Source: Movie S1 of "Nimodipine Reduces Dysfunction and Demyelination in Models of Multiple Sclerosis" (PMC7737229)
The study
The authors use rat models of multiple sclerosis, including experimental autoimmune encephalomyelitis (EAE), to examine blood supply and oxygen in the inflamed spinal cord, and test the vasodilator nimodipine. For EAE, adult female Dark Agouti rats are immunised with a myelin protein in incomplete Freund's adjuvant; controls get the adjuvant with saline.

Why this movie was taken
It illustrates the imaging used to measure blood velocity. In an anaesthetised rat, the cord beneath the L2 vertebra is exposed, with the dura left intact under mineral oil, and the dorsal surface veins are filmed. Fluorescent microspheres (1.9 µm), given through the femoral vein, mark movement in the blood; they are viewed with lamp illumination and an FITC filter. Single greyscale view. The methods give 10 Hz recording with 4 × 4 pixel binning; playback speed, elapsed time and scale are not stated for this file. Whether this rat has EAE or is a control, and whether it was filmed before or after any injection, is also not stated.

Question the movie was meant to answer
How do the microspheres move through the surface veins, and can blood velocity be measured from them?

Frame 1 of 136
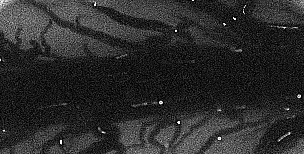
The dorsal surface veins of this rat's lumbar cord are carrying blood past the objective, and the microspheres report its motion. The broad dark trunk is probably the main longitudinal dorsal vein. Narrower vessels converge on it from both sides, as expected of tributaries draining the cord tissue toward the trunk. The vessels look dark because haemoglobin absorbs light, while the tissue between them gives a diffuse, brighter background. Arterioles set how much blood enters the cord, capillaries exchange oxygen, and these veins collect the outflow, so venous velocity is an indirect readout of perfusion; converting it to volume flow also needs vessel diameter. That matters here because the study asks whether inflamed cord is under-supplied with oxygen.

Blood is already flowing: several microspheres in the trunk and in a large side vessel are drawn into streaks lying roughly along the vessel axis, each the path covered during one exposure. Faster beads should leave longer, fainter streaks. Other beads are compact points, some over tissue or small vessels; they may be slow, stuck to a wall or lodged in capillaries, which one frame cannot separate. Nor can it give flow direction, or tell whether this cord is inflamed.

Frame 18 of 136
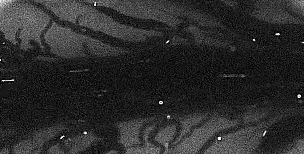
Blood is draining along the cord, and the microspheres now give flow direction: beads in the trunk, and a group that descends a large side vein and turns to run beside the trunk, all head the same way. The group keeps to separate, roughly parallel lanes at different speeds, as expected of laminar flow. A thin, brighter strip separates this vein from the trunk to the edge of the view, so if they join, they do so farther downstream. Trunk beads near the axis advance over twice as far per frame as those along its margins and leave longer, fainter streaks, which fits wall drag slowing the outer layers. For one trackable marginal bead, streak length roughly matches its advance per frame, so streaks can report velocity.

Some small vessels drain far more slowly. One bead lingers at a bend in the channel linking a tributary to the trunk, then advances about three times faster down that channel. Another inches around a looped venule toward the trunk.

Several compact beads have not moved at all, including one over the trunk while others stream past. That one sits on a faint, stationary strand crossing the vein, so it probably lies outside the blood; others may be stuck to vessel walls. All should be excluded from velocity measurements.

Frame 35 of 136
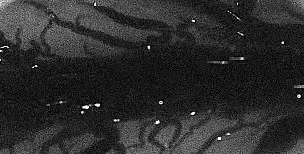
Blood keeps draining steadily into the trunk, and different layers move at different speeds. Two beads can be followed nearly along the whole visible trunk. The one nearer the axis covers about 1.5 times the distance of the one nearer the margin, each at a fairly constant pace and with streaks about as long as its advance per frame. This strengthens the case for streak-based velocimetry, although brief cardiac pulsations could be averaged out.

Along the opposite margin, one bead catches up with another and apparently passes it, although the slower bead looks closer to the axis. Depth probably explains this: the slower bead may lie nearer the vein's upper or lower wall, so velocity depends on which layer a bead samples.

Venules feed this slow outer layer. A bead leaves the looped venule and creeps along the trunk wall, gradually gaining speed, while another climbs the loop's limb to follow it. On the far side, a bead curves back against trunk flow toward a confluence and slows there. The fixed beads remain in place, supporting their exclusion.

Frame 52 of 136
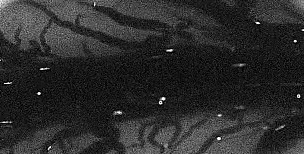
Trunk blood remains strongly layered, and the velocity gradient is now clearer. Along the far margin one bead advances steadily by about its own streak length each frame; a bead slightly deeper in the stream moves about twice as fast, and faint beads nearer the axis over three times as fast. This fits laminar flow with drag at the walls.

One bright, compact bead in the trunk travels only about one-sixth as fast as those axial beads, then drifts past the fixed bead without stopping. It is probably in a slow layer near the vein's superficial wall, so position across the vein alone cannot predict speed. Sampling such beads would underestimate peak velocity.

Two beads entering the view along the opposite trunk margin stay close together and speed up by about a third as the stream carries them along. By contrast, a bead in the narrow venule beside the loop slows to about half its speed or less as it reaches the trunk, presumably entering the sluggish wall layer. Joining the trunk therefore need not bring immediate acceleration.

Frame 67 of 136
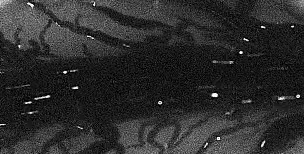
Side veins keep delivering blood to the trunk, and the downstream part of its far margin now shows a slow zone. The far-margin bead, steady until now, loses over half its speed and shrinks to a compact point where the large side vein comes to lie alongside the trunk. Another bead is slow nearby, but it is in that side vein, across the thin strip between them, so incoming blood need not be the cause. The bead has probably drifted into a layer closer to the wall, so even one bead's velocity changes along the vein.

The slow superficial bead instead gains about half its speed again while drifting slightly toward the axis, as expected if it moves into a faster layer. Upstream, two other compact beads creep along while a streaking bead passes roughly seven times faster; that bead mostly advances about its own streak length per frame.

A train of beads also descends one narrow tributary, its leader slowing near the trunk. A bead in the neighbouring tributary travels nearly twice as fast, so drainage velocity differs between adjacent veins. More beads need not mean more flow, since bead concentration may vary.

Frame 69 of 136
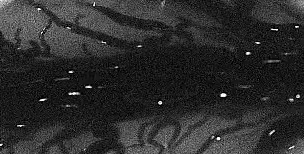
Blood keeps draining, and a sudden shortening of the streaks is not matched by an equal loss of pace. From frame 68 to frame 69, long bead streaks at both ends of the visible trunk shorten together by about a third. The same beads advance only modestly less, within the scatter usual between frames. A venous pulse strong enough to explain the streaks should have cut the advance as much, so a change in exposure or capture timing is likelier, although two intervals cannot exclude a small cardiac or respiratory pulse. The slow superficial bead hardly changes. Velocity is therefore best averaged over several frames.

Along the far margin, beside the large side vein, the slowed bead has regained part of its pace, while a faint bead almost alongside travels about five times faster, probably at a different depth. Within the side vein itself, a bead speeds up as it turns to run parallel to the trunk.

Another bead appears where a fine venule meets the narrow tributary and descends toward the trunk, probably by a parallel drainage route.

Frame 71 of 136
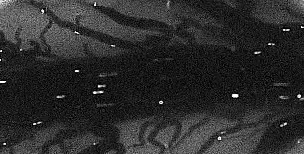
Blood keeps draining at a nearly steady pace, which argues further against a venous pulse. In both intervals most trackable trunk beads advance by almost the same amount, and each lane keeps its speed, yet their streaks lengthen together and then mostly shorten again. The slow superficial bead does this too, with little change in pace. A change in capture timing or lamp output, or frame blending, explains this better than venous pulsation; some streaks now even split into two dots. Advance between frames is therefore the safer velocity measure here.

The bead in the fine venule descends two to three times faster than its neighbours in the adjoining tributary, then is lost near the trunk, supporting a parallel drainage route. The tributary's leading bead also fades from view at the trunk, probably carried deeper, where blood absorbs its light and focus is poorer. Losing sight of a bead therefore need not mean it has stopped.

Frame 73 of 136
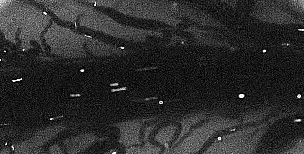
Blood drains through the trunk at an almost unchanged pace, and the central beads show that depth matters as much as position across the vein. Two bright beads lie almost side by side near the axis, yet one advances about 1.6 times as far per frame and overtakes the other. Faint beads pass at about twice the faster one's speed. The slower, brighter beads probably ride in layers nearer the superficial wall, so tracking only bright beads would underestimate trunk velocity.

Small venules also keep feeding the system. A bead emerges from a short side branch into the narrow tributary, while the bead ahead of it near the trunk dims, reappears and speeds up as it joins. Another travels up a thin venule past a fixed bead, so that bead is not blocking this vessel.

Along the far margin, beside the large side vein, a marginal bead loses roughly half its advance and becomes compact, while a neighbour in the side vein keeps moving, supporting a local slow zone rather than a general slowing of flow.

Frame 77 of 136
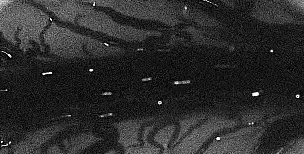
Blood keeps draining at a steady pace, and shear between its layers has now pulled apart the two beads that were side by side near the axis. Over four frames the faster one covered about twice the distance of its neighbour, more than the 1.6 times in the last note. A fainter bead on the far side of them moved only about a fifth faster still, so faint beads are not always twice as fast. The slow superficial bead, by contrast, advanced less than a quarter as far as the faster of the pair.

Drainage in the narrow tributary slows a little toward the trunk: a bead there loses about a fifth of its advance per frame as it nears the mouth, probably on meeting the sluggish wall layer. The bead ahead dims, reappears and continues along the trunk margin at much the same modest pace. Near the opposite margin, a bead entering behind another speeds up as it joins the stream. Tributary blood is thus slowed or accelerated depending on the layer it enters.

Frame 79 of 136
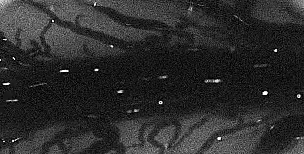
Blood keeps draining through the trunk at an unchanged pace, and a new pair of beads shows again that depth can outweigh position across the vein. The pair start level with each other, yet the one nearer the margin advances nearly twice as far and pulls ahead of the one deeper in the stream. The slower bead probably lies closer to the superficial or deep wall. The axial pair separate further, at about the same twofold ratio, and a faint bead still leads by about a fifth, so shear looks stable over these frames.

The bead in the thin venule climbs on past the fixed bead toward the trunk, confirming that this vessel drains. More beads arrive upstream, which probably reflects bead supply rather than greater flow.

The fixed beads and surrounding vessels shift slightly together, part of a small swing along the cord that has returned about every nine frames since the start, as expected of breathing. That tissue motion could account for about a quarter of the slowest beads' apparent advance, so it should be subtracted.

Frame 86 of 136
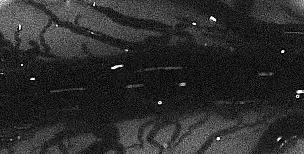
Blood keeps draining, but individual beads now change speed in opposite senses, which points to movement between flow layers rather than a pulse through the whole vein. A bead entering along the near side drifts toward the axis and speeds up by about 40%. The slow superficial bead roughly doubles its advance and slides past the fixed bead at the edge, even as the tissue shifts slightly the other way. Meanwhile the slower axial bead loses speed, and a marginal pair holds steady.

In that pair, the faster bead moves about three times as fast, catches its neighbour and overlaps it without a visible check, so they probably travel at different depths.

A bead drops from a short side branch into the narrow tributary several times faster than those nearer the wall or mouth, suggesting strong layering even there. In the far tributary, a blurred bead sharpens and brightens as it descends, probably rising toward the surface. The thin-venule bead instead fades as it reaches the trunk, consistent with sinking deeper.

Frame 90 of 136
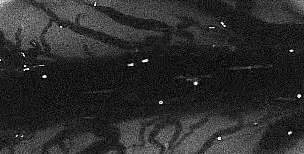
Blood keeps draining, and three layers at almost the same point along the trunk now show how steep the shear is. A compact bead near the axis slows to about two-thirds of its earlier advance, while a fainter bead, advancing about four times as far, draws level, and a third, the faintest, passes both at roughly nine times its pace. The compact bead is probably settling into a layer near the superficial wall. All three lie close together across the vein, so depth is the likely difference.

The marginal pair separate after overlapping, then nearly match speeds: the overtaker loses about a third of its advance while drifting toward the margin, and the overtaken bead speeds up. This weakens the earlier reading of an unhindered pass; a brief interaction, or exchange between layers, could explain it.

Upstream, beads descend a small venule and gather at the trunk margin. A bead also becomes visible in the thin venule near its junction, either new or the faded one resurfacing.

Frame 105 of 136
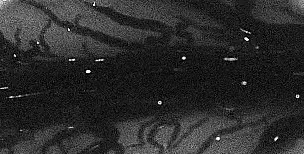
Blood keeps draining at much the same overall pace, but beads along the far margin are changing layers, and this rearranges their order. In the marginal pair, the trailing bead catches the leader, overlaps it for several frames and emerges ahead. It then speeds up by more than half to about four times its neighbour's pace, while the other stays slow and compact. If identities held through the overlap, the bead overtaken earlier has retaken the lead. This favours exchange between flow layers at different depths over a lasting interaction.

Upstream, two marginal beads both accelerate, and the leader passes a compact bead deeper in the stream that holds its speed. The compact axial bead also keeps a steady pace but dims and blurs, so my inference that slow, bright beads lie superficially is less secure: it may be near the deep wall.

In the large side vein, a bead closes on a creeping one roughly seven times faster, so flow is layered there too. Another climbs the looped venule, which still drains.

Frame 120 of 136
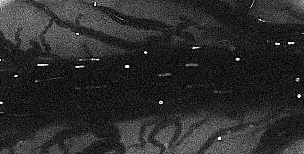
Blood keeps draining without a sustained change in pace, while layering reshapes individual bead tracks. Two marginal beads approach the narrow tributary's mouth at similar speeds. There the leader drops to about a third of its speed and becomes compact, while the follower accelerates, overlaps it and apparently emerges ahead. Incoming blood may create a sluggish pocket beside a faster layer, or the leader may simply have drifted closer to the wall.

Farther along, the slow marginal bead and the compact axial bead each roughly double their advance, then return to their former pace. Another compact bead upstream barely changes over the same frames, so local flow or layer changes fit better than a vein-wide pulse. In the large side vein, two compact beads creep along together while streaking beads sweep past along the outer wall.

In the narrow tributary a bead creeps, while in its neighbour one apparently travels over ten times faster. The creeping bead probably hugs the wall, so it cannot represent that vessel's mean velocity.

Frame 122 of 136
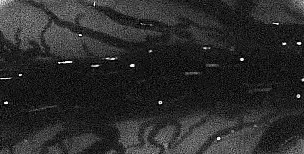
Blood keeps draining at an unchanged pace, and depth still separates fast from slow layers. Along the margin opposite the narrow tributary, a bead starts level with a compact one, then pulls far ahead, advancing roughly ten times as far per frame. It fades sharply while drifting toward the axis, probably sinking into deeper blood; the compact bead, though slightly nearer the axis, stays in a sluggish layer. On the tributary side, one bead moves about 1.5 times as fast as the bead ahead even while drifting outward, so it closes the gap.

Several creeping beads seem to slow slightly in the second interval, but the fixed beads shift backward together by a similar amount, so tissue motion probably explains most of it.

The tenfold contrast between the two neighbouring tributaries persists: one bead still creeps while the other streaks downstream. In the large side vein, a bead follows the outer wall, moving about twice as fast as the compact pair.

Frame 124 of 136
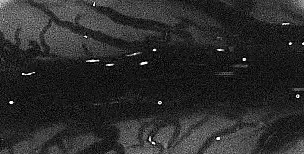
Blood keeps draining without a visible change in overall pace, and the side vessels now show how they turn their flow into the trunk. The fast bead in the wider tributary bends with the vessel near its mouth, and what is probably the same bead reappears as a faint streak pointing toward the trunk. It has likely sunk deeper, where blood absorbs its light. The neighbouring tributary's wall-hugging bead still creeps, though the contrast is now nearer fivefold. On the opposite side, a new bead rounds a sharp bend and climbs one limb of the looped venule, so this route remains open.

At the narrow tributary's mouth, one bead advances about six times as far per frame as the compact bead ahead, supporting a fast layer beside a sluggish pocket. Upstream, a streaking bead meets a compact one; only a single bent streak then remains, so overlap and shared transport cannot be separated.

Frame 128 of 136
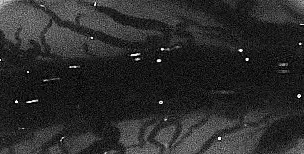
Blood keeps draining at a steady pace, and fast layers slide past slow ones without carrying the slow beads along. Upstream, the single bent streak of the last note resolves into two beads, so it was overlap, not shared transport: the fast one pulls ahead at a nearly constant advance, about eight times that of the compact bead left behind. A new bead passes another creeping bead near the opposite margin in much the same way. At the narrow tributary's mouth, the streaking bead also overtakes its compact neighbour and emerges ahead but fainter, probably deeper.

Other beads meet slow zones. One just inside that mouth region and one farther downstream lose half or more of their advance and become compact, while nearby streaks hold speed, so a vein-wide slowing is unlikely. The looped-venule bead climbs to the trunk margin, slowing there as it probably enters the wall layer. Another small venule brings a bead toward the trunk, showing continuing local drainage.

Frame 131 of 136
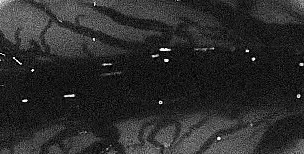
Blood keeps draining at a steady overall pace, and the narrow tributary now shows its own internal layering. A new bead descends this vessel, nearly doubling its advance within three frames, while the bead at the vessel's edge farther down barely moves, about tenfold slower. That supports the earlier guess that the creeping bead hugs the wall rather than reporting slow drainage of the whole vessel.

In the trunk, shear reorders beads again: a faint bead overtakes a brighter marginal one at nearly twice its pace. Upstream, the compact bead doubles its advance as its fast former neighbour slows slightly, probably by moving between layers. At the tributary's mouth, a fast bead reaches a creeping one and the two overlap. Ahead of them, a faint streak is about twice as long as its apparent advance, perhaps from frame blending or two beads, so streak length would overestimate velocity there.

A bead from the upstream side vessel also accelerates into the trunk, and another follows. The looped-venule bead is lost from view at the margin.

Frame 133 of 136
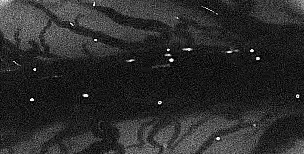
Blood keeps draining at a steady overall pace, and the overlap at the narrow tributary's mouth has resolved into two beads, so the fast one was passing rather than sticking to its neighbour. It emerges ahead, advancing roughly seven times as far per frame as the compact bead left at the margin. Two other beads close beside them also creep at different speeds, as expected if this sluggish pocket itself contains sheared layers.

Upstream, a marginal bead holds its pace while its streak lengthens and then shortens, and a fainter bead deeper in the stream moves about twice as fast. This again favours capture timing over a pulse, and advance over streak length as the velocity measure.

The narrow tributary's new bead continues downstream, still several times faster than the wall-hugging one. A bead streaks down the wide far tributary, and the thin-venule bead climbs slowly even though the fixed beads shift slightly backward, so that motion is genuine drainage.

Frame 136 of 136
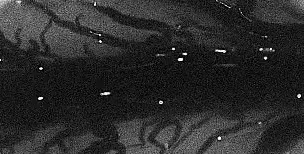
Blood keeps draining steadily to the end of the movie, and shear even sorts the sluggish layer at the narrow tributary's mouth. Of the three slow beads there, the middle one advances about three times as far as the outermost and pulls ahead of the inner one, while the bead that escaped continues at a constant pace, roughly six times the outermost bead's.

Inside that tributary, the new bead speeds up about twofold and draws level with the wall-hugging bead, strengthening the case for layered flow there. Near the opposite trunk margin, one bead gains about half its speed while drifting toward the axis, as expected on entering a faster layer. More beads arrive down the large side vein, and farther along the trunk's own margin beside it a streak overtakes a compact bead in the slow zone.

Microspheres therefore can report surface-vein velocity, but single beads sample particular layers. A reliable estimate needs many tracks, correction for tissue motion, and attention to faint, fast beads.

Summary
Dorsal surface veins collect blood leaving the cord. Here, narrow venules and larger tributaries feed a broad trunk, probably the main longitudinal dorsal vein; in rat cord a single posterior spinal vein runs along the surface [PMC7387706]. A second large vein turns to run beside the trunk, apparently without joining it in view. Times are frame numbers, because the elapsed time of this file is not stated. Beads were already streaking at frame 1, and their direction was clear by frame 18. Drainage continued to frame 136 without a sustained change in pace. Beads travelled in layers: faint beads nearer the axis often moved several times faster than compact beads in slow layers, up to about ninefold at frame 90. Beads entering from side vessels sped up or slowed, depending on the layer they joined. Slow zones appeared along one trunk margin: downstream, beside the second vein (from about frame 64 to the end), and at the narrow tributary's mouth (frames 113–136). Streaks changed length together, as at frames 69–71, but bead advance showed no shared swing beyond scatter, so a strong venous pulse is unlikely. The tissue swung slightly about every nine frames throughout, as expected of breathing. Several beads stayed fixed.

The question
The movie answers this partly. Microspheres clearly move through the surface veins in one direction along the trunk, in sheared layers, and can be tracked individually (frames 18–35, 52, 86–90, 128–136). Relative velocity can therefore be measured from advance between frames. Streak length is less reliable, as frames 69–71 and 131–133 show. Absolute velocity needs a scale and frame interval for this file, and volume flow also needs vessel diameter. Fixed beads should be excluded, tissue motion subtracted (frames 79, 122), and many tracks averaged, because bright, slow beads would bias the estimate downward. The movie cannot show whether flow is altered by EAE or nimodipine.

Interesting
First, beads slow repeatedly along one trunk margin, near the narrow tributary's mouth (frames 113–136) and farther downstream (frames 64–136). Faster beads pass at the same places, so these are probably thin wall layers rather than stagnant blood, and inflow need not cause them. Slow flow there might favour leukocyte adhesion in inflamed cord. I am confident of the slow beads but not of that consequence; imaging labelled leukocytes with beads in EAE and control rats would test it.

Second, neighbouring tributaries carried beads at very different speeds, about tenfold at frames 120–122. This could mean uneven drainage of adjacent cord territories, but one slow bead probably hugged the wall, since another in the same vessel moved about ten times faster (frame 131), so confidence is low. Many tracks per vessel, with diameters and local oxygen measurements, would help.

Third, many bright beads travel slowly, and a few remain fixed from frame 1 to 136. In 50 µm channels, red cells drive 2.9 µm beads toward the wall [PMC8539585], so beads may oversample slow layers, although this trunk is far broader than its tributaries and the effect here is unmeasured. One fixed bead sits on a stationary strand crossing the trunk and probably lies outside the blood; others may adhere to endothelium. Slow beads are clear, the causes are guesses. Depth-resolved imaging with labelled red cells and endothelium would separate these.

